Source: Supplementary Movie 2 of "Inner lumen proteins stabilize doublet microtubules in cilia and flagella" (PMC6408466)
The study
The authors study what keeps the microtubules of motile flagella stable while they beat. They use mutants of the green alga Chlamydomonas lacking one or both of two conserved flagellar proteins, FAP45 and FAP52, and examine their motility and flagellar structure.

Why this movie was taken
It is part of the basic description of how the mutants move. It is a high-speed movie of live cells in TAP, their normal liquid culture medium. Four labelled panels: wild type (top left), fap45 (top right), fap52 (bottom left) and the double mutant fap45fap52 (bottom right). The methods describe motility videos as taken by dark-field microscopy at 600 frames per second, which probably applies here; in dark field, cells and flagella appear bright on black by scattered light. No fluorescent marker is described, so the colours should not be read as reporters. No clock or scale bar is visible in the first and last frames, and the playback speed is not stated.

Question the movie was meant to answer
How do the flagella of swimming cells beat in each mutant, compared with wild type?

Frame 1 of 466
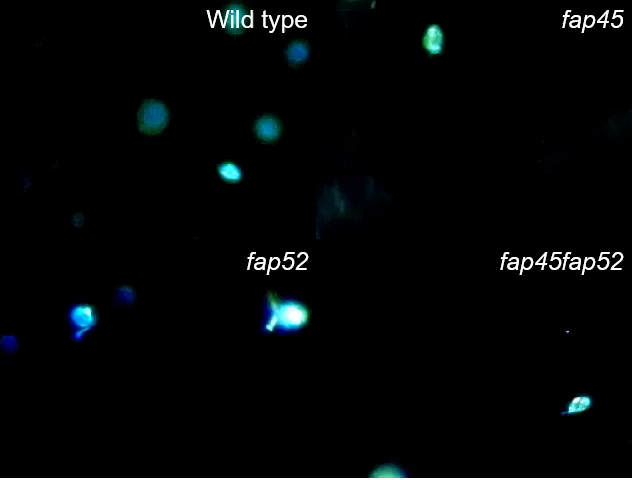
Each Chlamydomonas cell is a roughly 10 µm swimmer that pulls itself along with two anterior flagella, normally beating in a breaststroke at about 50–60 cycles per second. In each flagellum, dynein motors anchored on nine doublet microtubules slide neighbouring doublets past one another, and the axoneme's linkages and regulatory complexes turn that sliding into travelling bends. The doublets must therefore withstand repeated strain. Structural work places FAP45 and FAP52 inside the B-tubule of the doublet, where they probably brace its wall; the mutants test whether losing one or both alters the beat. If the movie was taken at 600 frames per second, each normal beat would span about ten recorded frames.

At this instant, the fap52 cells show the motile apparatus best: one holds two flagella splayed from its anterior end, and another has at least one projecting from its body. This mutant can therefore still assemble flagella. The double-mutant cell carries a thin projection at one pole, probably part of a flagellum. Flagella are not resolved on the wild-type or fap45 cells, many wild-type cells lying out of focus, so their absence here says nothing about assembly. One frame cannot reveal beat frequency, waveform or swimming speed.

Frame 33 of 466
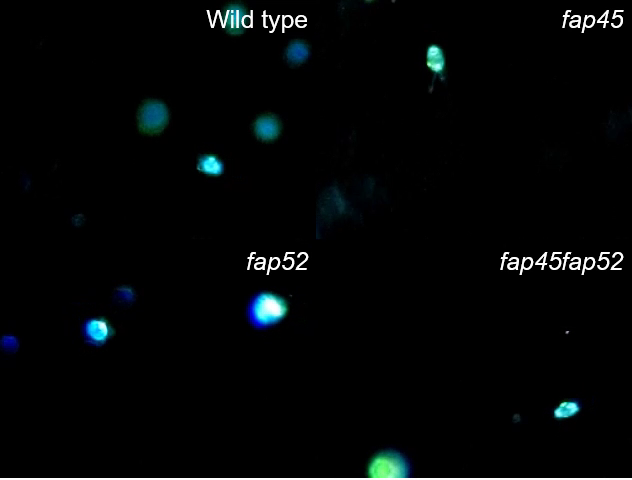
All four strains are swimming by repeated cycles of a power stroke and a recovery stroke. The focused cells lunge toward their flagellar end, then stall or slip back slightly when the flagella reappear ahead of the body. That is expected at this scale: drag stops the cell almost as soon as thrust ends, so the recovery stroke gives back some distance. The cycle recurs about every 9–10 frames in wild type and fap52, 11 in fap45 and 12 in the double mutant, roughly 63, 55 and 50 beats per second if 600 frames per second applies.

fap45 flagella now extend ahead of the cell, so this mutant also assembles them. The double mutant advances toward its thin projection, supporting the earlier guess that it is flagellar.

The wild-type and single-mutant cells progress similarly, while the double-mutant cell covers about two-thirds as far. Its strokes are not visibly weaker: from lunge to lunge it advances as far as wild type. It completes fewer beats and is caught before finishing its third lunge. With one cell, the slower rhythm could be individual variation.

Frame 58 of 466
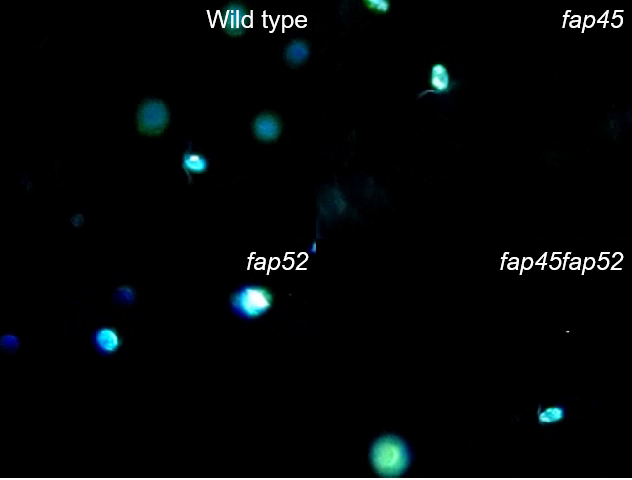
The wild-type cell now shows how its beat makes net progress: its two flagella curl into hooks ahead of the body during recovery, sweep back alongside it, hook again about nine frames later, and are now spread sideways in what is probably the next power stroke. The spread flagella push a lot of water; the hooked ones, with a bend probably travelling from base to tip, push less, so the small backslip during recovery does not cancel the advance.

The fap45 flagella cycle through similar hooked and spread shapes. The focused fap52 cell shows a curled flagellum intermittently, and the double mutant now has one swept beside its anterior end. Both mutant cells keep advancing, so sliding is still being converted into bending without either protein.

The double-mutant cell advances about as far as wild type here, because this interval catches three lunges of each cell. Per beat the two gain equal ground, while the double mutant still needs about 12 frames per cycle against wild type's 9–10. A subtler loss of doublet stability could still be hidden in a near-normal beat.

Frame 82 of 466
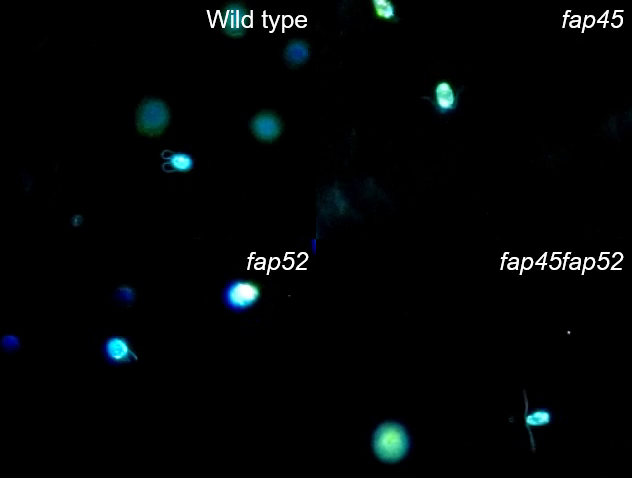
The double mutant now shows its effector organ clearly: both flagella reach out from opposite sides of the anterior end, long and nearly straight, as in mid power stroke. Losing FAP45 and FAP52 together has therefore not visibly shortened or broken these flagella, and both sides are beating together.

The wild-type cell is at the opposite phase, with paired loops ahead of the body in recovery, after about two and a half beats. Its poses and lunges return every 9–10 frames, as they do in the focused fap52 cell, whereas fap45 takes nearer 10–11 and the double mutant about 12. The double mutant's slower beat might come from less well-braced doublets sustaining sliding less efficiently, but with one cell per strain, ordinary cell variation could explain it.

The focused fap52 cell advances toward its reappearing flagellum. The double mutant and fap52 travel about as far as wild type and fap45 somewhat farther, so thrust is preserved in every strain.

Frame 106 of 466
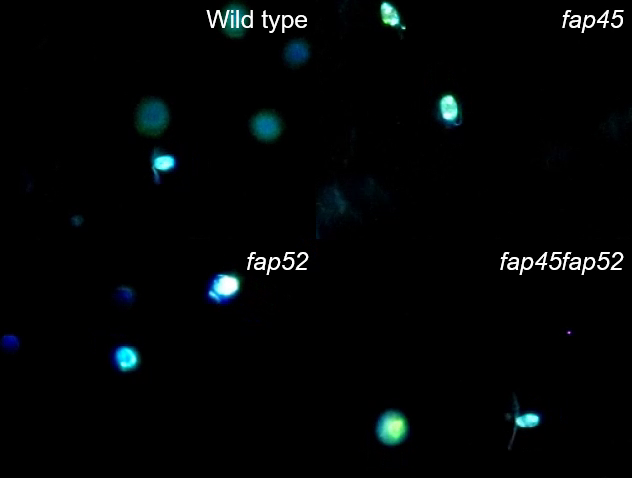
The double-mutant cell is now running a regular, complete breaststroke: its flagella spread, sweep back beside the body, re-form ahead of it, and spread again, twice over, each cycle taking 12–13 frames. fap45 runs the same sequence somewhat faster, in about 11, and the wild-type cell returns to the spread pose after 20 frames, having completed two beats. If 600 frames per second applies, that is about 48, 54 and 61 beats per second. The stages recur in the correct order, so the differences are real for these individuals, though cell-to-cell variation remains possible with one timed cell per strain.

The double mutant gains only about two-thirds of wild type's ground over the interval, but it has completed two beats against wild type's two and a half. From lunge to lunge it advances at least as far, so the speed loss comes from slower cycling. Its doublets still carry large bends without visible breakage.

The brighter fap52 cell now shows flagella folding beside its anterior end as it advances. A second, out-of-focus double-mutant cell also moves, so motility is not confined to one individual.

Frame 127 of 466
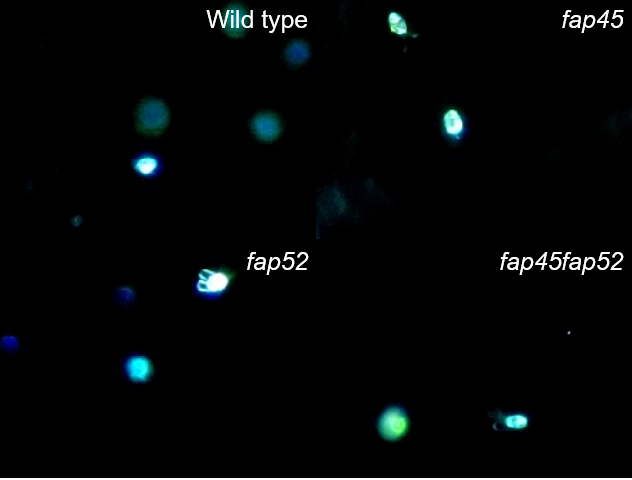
The fap52 cells are beating on a wild-type-like schedule. In the brighter one, both flagella fold into paired loops ahead of the body, each doubling back on itself, open outward three frames later, sweep alongside, and re-form nearly the same loops after ten frames. The other fap52 cell re-extends its flagellum at the same interval. Wild type lunges every 9–10 frames and both fap45 cells every 10–11, while the double mutant takes 12–13.

Only the double mutant is clearly slow in these few cells; loss of FAP45 alone costs little and loss of FAP52 alone almost nothing. The two proteins may partly cover for each other, but strain background or individual variation could produce the same pattern. The tight fap52 loops show that its doublets still tolerate sharp bends.

Wild type seems to gain more ground than the double mutant, but the cells are caught at different phases: wild type has just finished a power stroke, while the double mutant has looped flagella in recovery. Unequal backslip therefore inflates the difference.

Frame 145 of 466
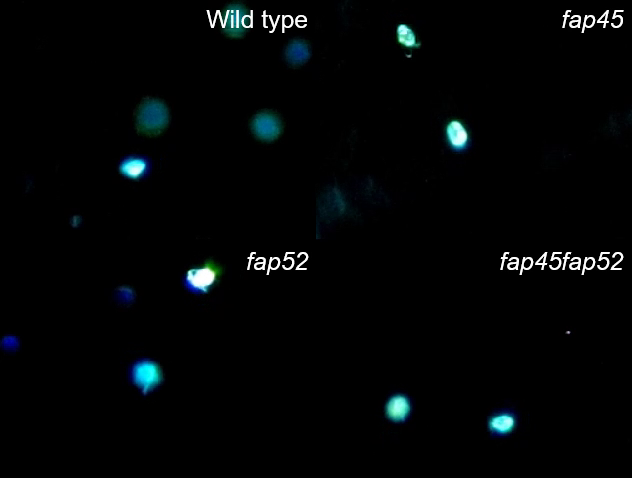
Flagella lacking both proteins are still completing full breaststrokes, but more slowly, and this now holds in two cells. The focused double-mutant cell repeats its sequence (loops, spread, sweep back, loops again) after about 12 frames, and the second one, too blurred to show its flagella clearly, lunges and slips back about every 13. Both fap45 cells need only 10–11, and wild type and both fap52 cells 9–10. Individual variation is thus a weaker explanation for the double mutant, though strain background remains possible.

Dyneins on one doublet step along the neighbour's B-tubule, the tubule FAP45 and FAP52 line, so losing both may make that track less effective; this is a guess.

The focused double-mutant cell now seems to gain slightly more ground than wild type, but it ends in a later phase than it began. Compared at matching phases, both advance about equally per beat, so slower cycling could explain any speed loss.

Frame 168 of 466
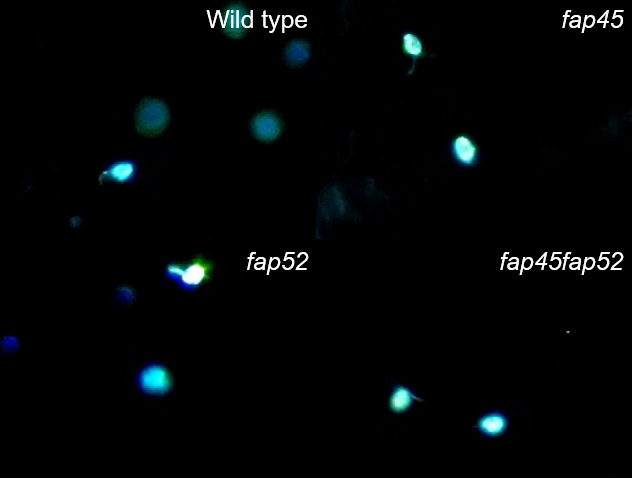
The second double-mutant cell now resolves the flagella its blur had hidden. Two curved flagella rise from its anterior end, then at least one straightens out to the side and sweeps back as the cell lunges forward. The sequence repeats after 12–13 frames, so a working but slow pair of flagella without FAP45 and FAP52 is not peculiar to one individual. The first double-mutant cell, now losing focus, keeps a similar rhythm.

Single mutants stay closer to wild type. The bright fap52 cell opens its flagella in a V, sweeps them back and re-forms them ahead of the body on a cycle of about 10 frames, almost the same as wild type's 9–10, and both fap45 cells take 10–11.

Both double-mutant cells advance about a quarter less than wild type, having fitted in fewer beats; per beat they gain as much. The two fap45 cells differ more from each other than most strains do, partly through beat phase. Any stabilising role of these proteins is not exposed as beating failure here.

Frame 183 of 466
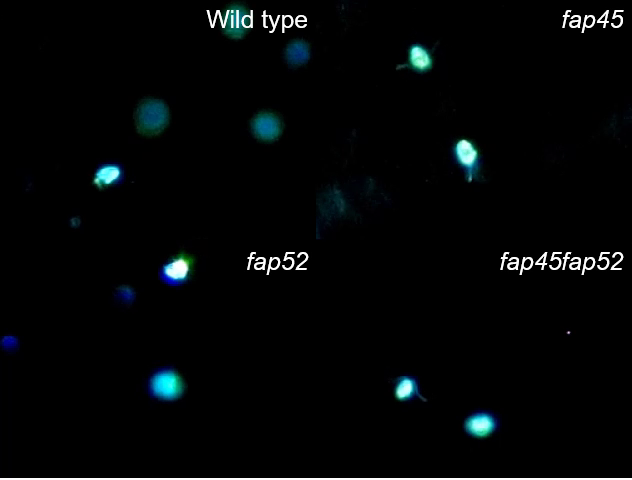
The second double-mutant cell, now the sharper of the two, shows its whole cycle: flagella sweep beside the body, form paired loops ahead, then spread and sweep again, with lunges 12–13 frames apart. The first cell has blurred but lunges on the same schedule. Doublets lacking both proteins bend sharply and recover each cycle, so any weakness is probably too subtle to show here.

The single mutants remain quicker. The upper fap45 cell opens its flagella into a wide V, sweeps them back, re-forms them ahead and spreads them again in about 10 frames, close to wild type; the lower one needs about 11. The bright fap52 cell re-extends its flagella after 10. Cells of one strain thus differ by about a frame, while the double mutant stands two to three frames apart from wild type.

The lower fap45 cell gains little net ground largely because it is caught in recovery: it slips back with flagella ahead, lunges forward, then begins slipping again. The other swimmers advance by broadly similar amounts, each having fitted two lunges into this short interval.

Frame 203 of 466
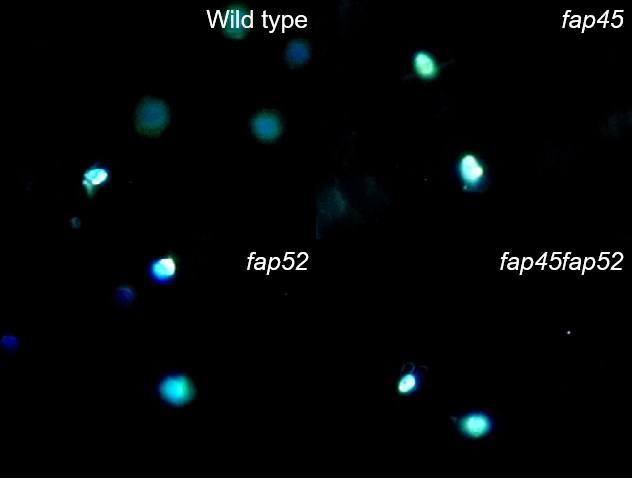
The wild-type and fap52 cells are running almost interchangeable breaststrokes. In each, flagella fold ahead of the body, reach out, sweep out of view or alongside it, and fold again after about 10 frames, twice in succession. The upper fap45 cell returns to its sideways spread, and the lower one repeats its poses, every 10–11 frames.

Both double-mutant cells remain slower. The focused one takes about 13 frames from paired loops, through spread and sweep, back to loops, and the other re-extends a flagellum on a similar schedule. Slow cycling thus fits combined loss better than loss of FAP45 alone. The proteins may partly compensate for each other in supporting the doublets, though two cells cannot establish this.

The double mutants seem to gain little ground because they end in recovery; compared loop to loop, the focused cell's advance per beat is at least comparable to wild type's.

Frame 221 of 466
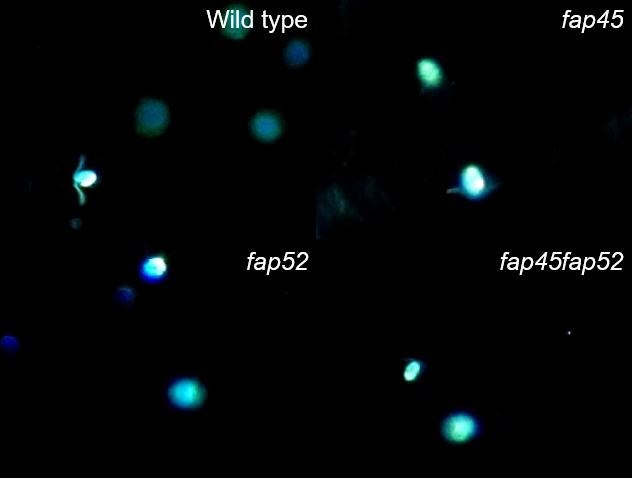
The double mutant's breaststroke remains complete but slow. Over these 18 frames its focused cell goes from paired loops through reach, sideways sweep and loop again, repeating each pose after 12–13 frames, and the other double-mutant cell re-extends a flagellum on the same schedule. Wild type and both fap52 cells fit nearly two beats into the interval, at 9–10 frames each, and the fap45 cells need 10–11. This strengthens the link with combined loss, though two cells still cannot rule out strain background.

The extra time is spread over the whole cycle. Each wild-type beat drives the body forward for 5–6 frames and lets it slip for about 4; in the double mutants these phases last about 7 and 5. Doublets lacking both braces might slow force build-up in both directions, but cooler cells or a faster recording rate would stretch the beat just as evenly, so this is a guess.

The double mutants gain more ground because they begin in recovery and end after a power stroke; at matching phases, the focused cell's advance per beat is similar to wild type's.

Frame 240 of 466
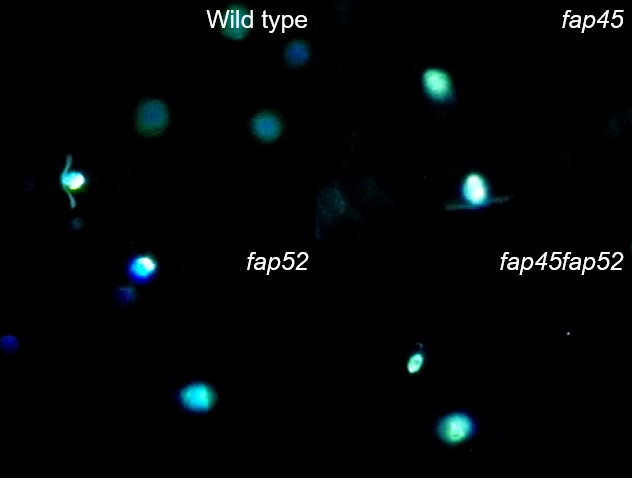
Removing either FAP45 or FAP52 alone leaves the beat cycle essentially intact here. Both fap45 cells and both fap52 cells return to the same flagellar pose after about 10 frames, twice over, in step with wild type's spread, loop, reach and spread. The lower fap45 cell ends with both flagella held nearly straight to either side of its anterior end, so they are entering the power stroke together and their doublets still carry full-length bends.

The focused double-mutant cell lags: after one lunge it slips back as a flagellum reappears ahead of it, then lunges and slips back again about 13 frames later. This fits partial redundancy, each protein perhaps bracing the B-tubule well enough alone, but individual or strain differences remain possible.

That cell advances less overall because it completes fewer beats and ends in recovery. From lunge to lunge it gains at least as much as wild type does per beat, so slower cycling, rather than weaker strokes, still explains the deficit best.

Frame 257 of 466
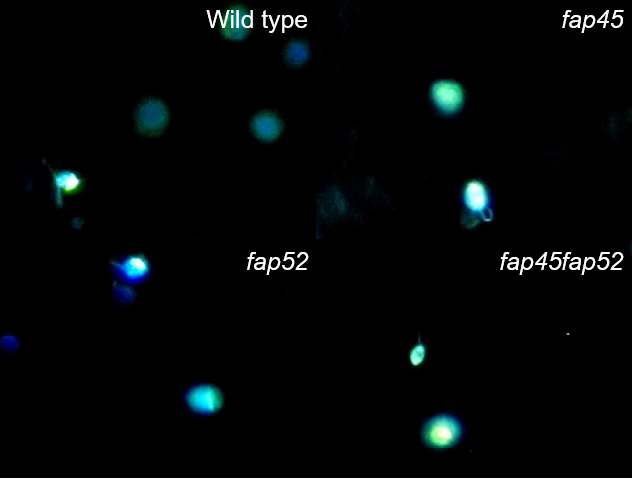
The fap45 mutant shows how much strain its doublets tolerate. In the lower cell, both flagella sweep from straight to alongside the body, form paired loops ahead, reach out, spread and sweep again, and at the end one is folded into a nearly closed loop, sharpest in curvature as it recovers. Its partner is blurred, probably because the cell is rolling and the two lie at different depths, so this is not evidence of uneven beating. Spread and looped poses each return after about 10 frames, so doublets without FAP45 bend tightly and straighten every cycle without visible damage.

Wild type completes a beat in 9–10 frames. The focused double-mutant cell takes 12–13 between lunges, each preceded by a flagellum extended ahead, and the other double mutant, whose flagella are unresolved, lunges about every 12. The slowing is thus shared by both cells. Per beat the focused one still advances at least as far as wild type, assuming equal magnification, which again favours slower cycling over weaker strokes.

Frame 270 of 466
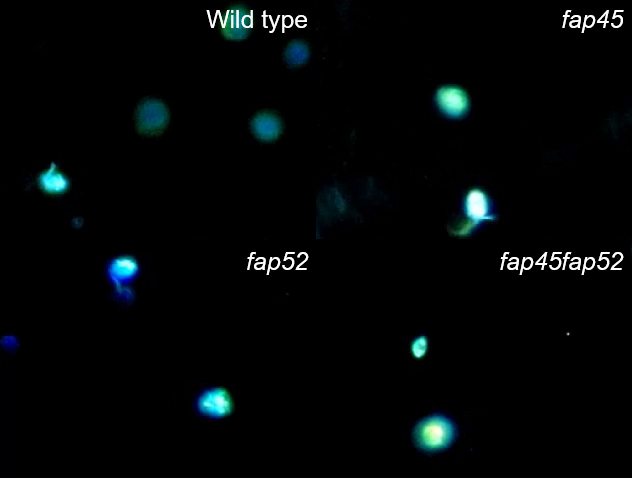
The double mutant keeps its slow, regular beat. Its focused cell shows a thin flagellum ahead, pulls forward as the flagellum sweeps out of view, slips back, re-extends a flagellum and is lunging again 13 frames after the first lunge. The other double-mutant cell, too blurred to show its flagella, lunges at about the same interval.

The lower fap45 cell is quicker: its flagella go from loops through reach, spread and sweep back to loops in about 10 frames. Wild type and the bright fap52 cell, whose flagellum folds down beside its anterior end twice, take 9–10. The separation between combined and single loss therefore holds in this interval too.

Wild type's larger net gain reflects phase, since the interval catches two of its lunges and ends just after the second, whereas the double mutant is still in its second lunge. Between lunges the double mutant gains more per beat than wild type, whose flagella are blurring as it leaves the focal plane, so tilted swimming may shorten its apparent advance.

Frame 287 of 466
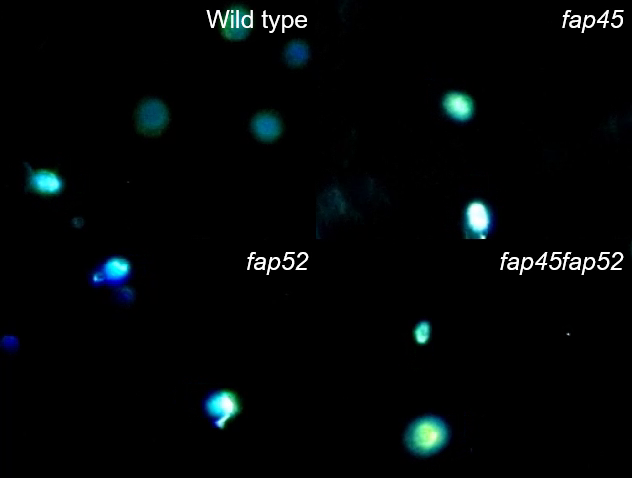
The bright fap52 cell gives a clear view of how a beat turns sliding into thrust. Its visible flagellum stands out sideways, sweeps back along the body, folds ahead, reaches out and spreads again after about 10 frames, then sweeps back and forms a small loop ahead. Sweeping back and re-forming ahead each occupy about half the cycle, so neither part is visibly stalled without FAP52.

The other fap52 cell re-extends its flagellum after 9–10 frames, the same as wild type, so both fap52 cells stay with wild type and well apart from the double mutant.

The focused double-mutant cell lunges, slips back with a flagellum ahead, and lunges again 13–14 frames later. It gains roughly twice wild type's distance because the interval captures two of its lunges, while wild type completes one and is still in its second; at matching phases the difference largely disappears. Its slower cycle is visible here only when beats, rather than distances, are compared.

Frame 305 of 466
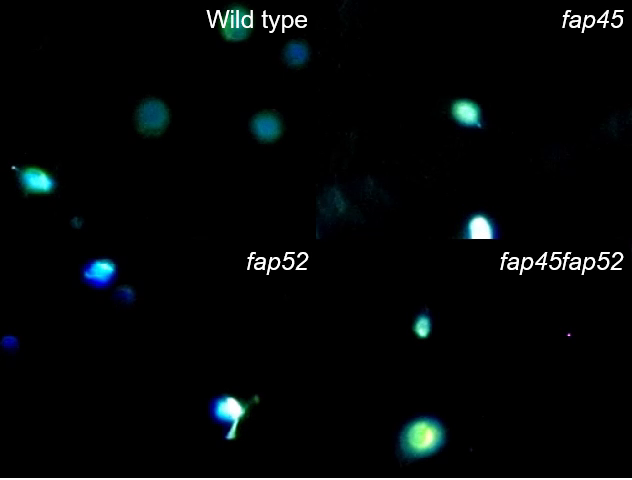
Flagella lacking FAP52 are beating as fast as wild-type ones here. In the lower fap52 cell, a flagellum reaches out sideways, sweeps back, and then two tips reappear ahead of the body. Almost the same sequence repeats every 9–10 frames, ending with both flagella opened in a wide V at the start of a power stroke. The bright fap52 cell re-forms its flagellum ahead of the body about every 10 frames, and wild type re-extends one every 9–10. Both sides of the fap52 cell thus bend together, on time, without this protein.

The focused double-mutant cell re-extends a flagellum after about 13 frames, slipping back and then lunging in between. It advances less than wild type overall because it completes fewer beats and ends in recovery; between matching poses, its gain per beat is at least comparable. Slower dynein-driven cycling with both proteins missing again fits better than weaker strokes, though only two individuals have been timed.

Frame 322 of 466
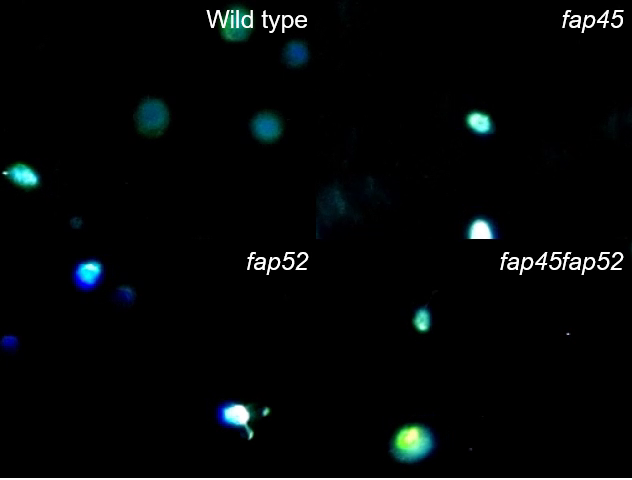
Without FAP52, the lower fap52 cell's two flagella keep beating together at the wild-type rate. Opened in a V at the start, they sweep back, reappear as short tips ahead of the body, reach out and spread, then re-form the tips and reach again about nine frames after the first reach. Wild type extends a flagellum ahead every 9–10 frames. A doublet lacking FAP52 therefore still lets dynein sliding build and reverse bends at normal speed, which fits FAP45 supporting the B-tubule well enough alone.

The focused fap45 cell takes about 10 frames between views of a flagellum ahead. The double mutants are slowest: the focused cell slips back, lunges, slips again and shows a similar extended flagellum after about 13 frames, and the other, blurred cell lunges 13–15 frames apart. The focused one advances less than wild type overall, but pose to pose its gain per beat is similar, so slower cycling still explains the shortfall better than weaker strokes.

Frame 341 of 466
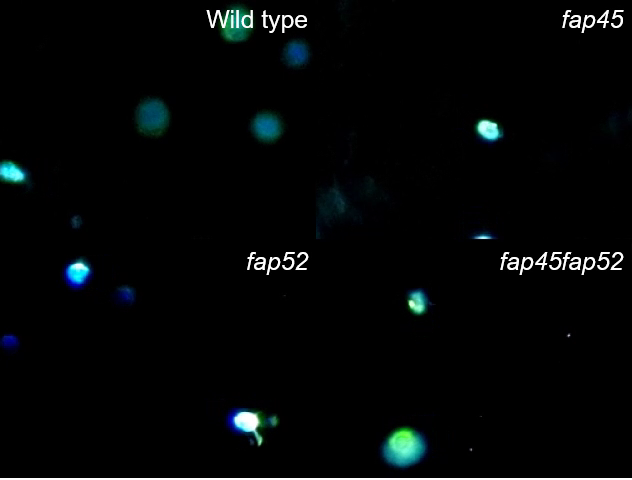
The double mutant completes a full but slow beat: the flagellum of its focused cell, extended ahead at the start, reaches sideways, sweeps back beside the body, reappears faintly ahead, then repeats the sideways reach and the sweep, each about 13 frames later. The lower fap52 cell completes two beats in 19 frames. Its flagella reach ahead, straighten out to both sides, re-form as short curled tips and reach again every 9–10 frames. Wild type beats at the same interval, and fap45 takes about 10. FAP45 or FAP52 alone thus still seems enough for near-normal cycling.

The double mutant gains more ground than wild type because it starts in recovery and ends after a power stroke; between matching poses, its gain per beat is similar. A bright spot emerging on its flank is probably the eyespot coming into view as the cell rolls. The beat interval stays the same meanwhile, so rolling does not explain the slow timing.

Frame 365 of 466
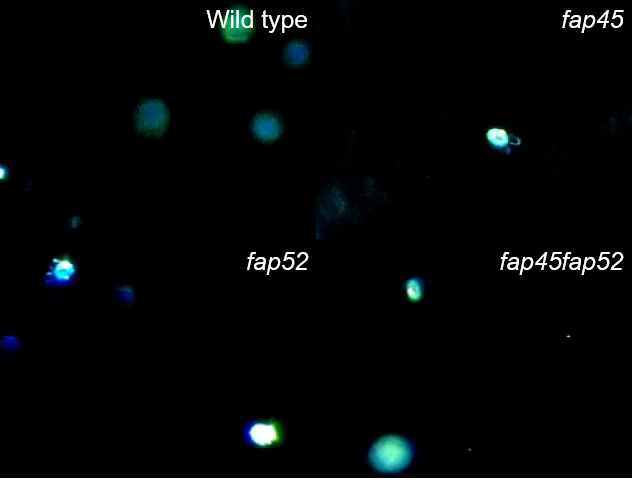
The double mutant keeps a steady but slower beat. Its focused cell slips back, lunges with a flagellum out sideways, slips again and lunges once more, each stage returning after about 13 frames. The out-of-focus cell lunges every 12–14 frames, so the slow rhythm is seen in both individuals together.

Single mutants complete two beats in about 20 frames. The lower fap52 cell's flagella go from swept back, through short curled tips and a straight reach, to swept back again, twice. The bright fap52 cell and the fap45 cell re-form folded flagella ahead on a similar schedule, with one fap45 flagellum again bent into a nearly closed loop.

At matched poses, the double mutant gains at least as much ground per beat as the single mutants, so dynein sliding still yields similar thrust, and combined loss seems to affect mainly cycling rate. The focused wild-type cell is leaving view with its flagella unresolved, so wild-type timing is unavailable for the rest of this interval.

